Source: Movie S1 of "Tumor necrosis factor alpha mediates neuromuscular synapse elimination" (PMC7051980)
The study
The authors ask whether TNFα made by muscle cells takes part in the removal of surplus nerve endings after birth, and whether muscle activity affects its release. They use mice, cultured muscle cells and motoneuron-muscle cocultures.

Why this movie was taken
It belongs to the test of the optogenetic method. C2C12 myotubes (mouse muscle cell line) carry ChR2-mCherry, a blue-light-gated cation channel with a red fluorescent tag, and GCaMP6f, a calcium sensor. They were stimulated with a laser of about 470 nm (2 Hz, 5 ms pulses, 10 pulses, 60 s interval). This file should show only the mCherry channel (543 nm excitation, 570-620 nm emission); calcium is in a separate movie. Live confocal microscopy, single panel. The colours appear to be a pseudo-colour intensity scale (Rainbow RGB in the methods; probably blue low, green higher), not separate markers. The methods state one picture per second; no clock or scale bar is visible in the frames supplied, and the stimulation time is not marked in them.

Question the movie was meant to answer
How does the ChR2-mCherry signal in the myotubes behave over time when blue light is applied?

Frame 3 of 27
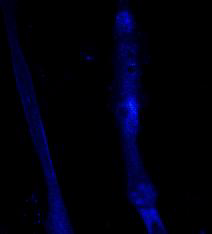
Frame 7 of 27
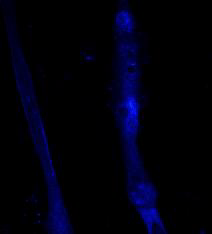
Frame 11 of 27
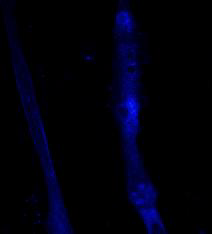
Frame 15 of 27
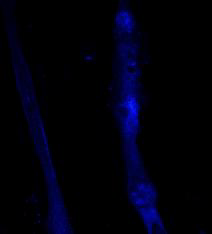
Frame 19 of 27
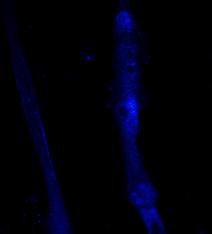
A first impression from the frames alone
The flat level after the drop may hide a slow recovery of the tag. Seen: the lit segment stays flat, within about 4%, and its patches and shaft look if anything slightly stronger from about frame 10 than in frames 3-9. Over the same frames the unlit tail and neighbour lose roughly a third to a half. Inference: if the remaining mCherry bleached at the unlit rate, a flat trace would need compensation of similar relative size, so lit-to-unlit signal rises substantially. A dark fraction returning over seconds, perhaps helped by the imaging light, would do this. mCherry-derived proteins can be made photoswitchable, so this is plausible but unproven. A bleach-resistant fraction, another emitter or resupply from out-of-focus membrane also fit. This weakens my earlier plain statement of no recovery.

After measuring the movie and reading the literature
Blue-bleached tag leaves a residue that barely fades
In two filmed muscle cells, blue light took away more than half of a red tag's glow and the remainder then stayed almost constant while unlit parts kept fading; a remainder that resists fading fits this better than a slow recovery of the tag, though a small recovery is possible in one of the two.

What cannot be settled comes first: no spectrum, dark gap or fixed cell is available, so the cause of the flat signal is untested, and the evidence is two lit myotubes in two movies.

The flat level is real. In Movie S1 the lit shaft drops to about 0.35 in one step and then changes by -0.07% per frame, while the tail of the same cell and a neighbour lose 1.2 and 1.8%. At the end the lit segment keeps 98% of its early post-light signal, the tail 76% and the neighbour 68%. Pixels of equal displayed brightness fade outside the lit zone but not inside it, so this is no display floor. The reported strengthening from frame 10 is absent in 4 of 4 regions.

Movie S3, a second myotube, repeats it. Before light the future lit zone fades at 0.40% per frame. Afterwards its core gains about 1% over 50 frames while the unlit right end loses about 10%.

Does this hide a recovering tag? As main cause, probably not. Unlit fading differs at least four-fold between the movies, yet both residues are nearly flat. Recovery that balances bleaching also predicts that strongly depleted pixels rise and weakly depleted ones fall; S1 does not show this. Fitted across pixels, recovery alone is worse than a resistant residue in both movies, and in S1 the fitted recovery is zero. Against me, S3 is fitted better with a small recovery added (0.08% of the dark pool per frame), its slopes are weakly ordered that way, and the authors' 25-cell mean drifts up slightly. Part of that may be membrane exchange, visible at the box edges.

The simpler reading, an inference, is that blue light removes a labile part at once and leaves a remainder that imaging scarcely bleaches. In S1 unlit fading also fits slightly better if it heads for a similar plateau, but the gain is small. mCherry bleaching in yeast needs two exponentials and a constant, with dark-state recovery near a millisecond.

The residue follows the pre-light red map, so it belongs largely with the tag. In both pairs the green gain also follows the mCherry map better than the sensor's map. A photoproduct, lost quenching or local channel density would each fit; the paper's YFP and RFP controls speak against a pure photoproduct.

Fig. 1f plots the plateau, without an unlit comparison. Fig. S2 could not be opened. This is a modest photophysical effect of a known kind.

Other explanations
(a) Slow recovery of a dark mCherry state balancing the bleaching, as main cause: about 10%. Against: tests 1-3 above; measured mCherry ground-state recovery is about 1 ms, though slower dark states are not excluded. For: a minor recovery improves the S3 fit. Recovery driven by the imaging laser would partly scale with bleaching, so the four-fold argument alone does not exclude it.
(b) Another emitter or green bleed-through, as main cause: about 15%. For: green steps up in the same box at the same frame and stays flat (-0.05 and -0.11% per frame), and improves prediction of the S1 residue (R2 0.944 to 0.967). Against: no gain in S3 (0.880 to 0.882); nuclei keep red residue (20 of 29) with little green (1.5); frame-by-frame correlation -0.01 and 0.12, a weak test because noise is independent. GCaMP redding should follow the sensor map, but the red map predicts the residue better (weights 0.81 and 0.17), and redding took minutes in cells.
(c) Lateral or out-of-focus resupply, as main cause: about 7%. Seen at S3 edges: +0.15 and +0.14% per frame at x40-50 and x180-195, against about +0.03 in the core. Out-of-focus resupply not testable.
(d) Display or codec effect: about 3%; matched-level unlit pixels fade.

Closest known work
Nearest: PMC13034455 (opened). mCherry in yeast bleaches with two exponentials plus a constant; ground-state recovery about 1 ms. Same: mCherry bleaching is not one exponential. Differs: 532/561 nm at kW/cm2, no blue box, no seconds-scale residue beside unlit membrane. Left as new: only that blue-bleached ChR2-mCherry residue in 2 myotubes barely fades next to fading unlit membrane.
PMC4169462 (opened): reversible photoswitching in FRAP; same caution, other tags.
PMC4575167 (opened): GCaMP turns green to red under 450-500 nm; minutes rather than seconds, and here the residue follows the mCherry map.
PMC6271172 (opened): non-exponential bleaching of membrane dyes. PMC8775990 (opened): multiphoton mCherry bleaching; not decisive.
Abstract only: PMC11543600 (dye photoconversion artefacts); PMC13528277 (rsCherryRev against mCherry).

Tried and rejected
Rise from frame 10: 0 of 4 regions. Display floor: rejected at 4 of 4 levels. Frozen frames: rejected. Lateral refill as main cause: confined to S3 edges. Recovery-only model: worst fit in 2 of 2 movies. Two-part fit of the S1 lit trace: only 5-7% fades at an unlit rate. Frame-by-frame red-green coupling: none, weak test. Searches for mCherry red-to-green conversion found no direct open paper. Picture of Fig. S2: not available.

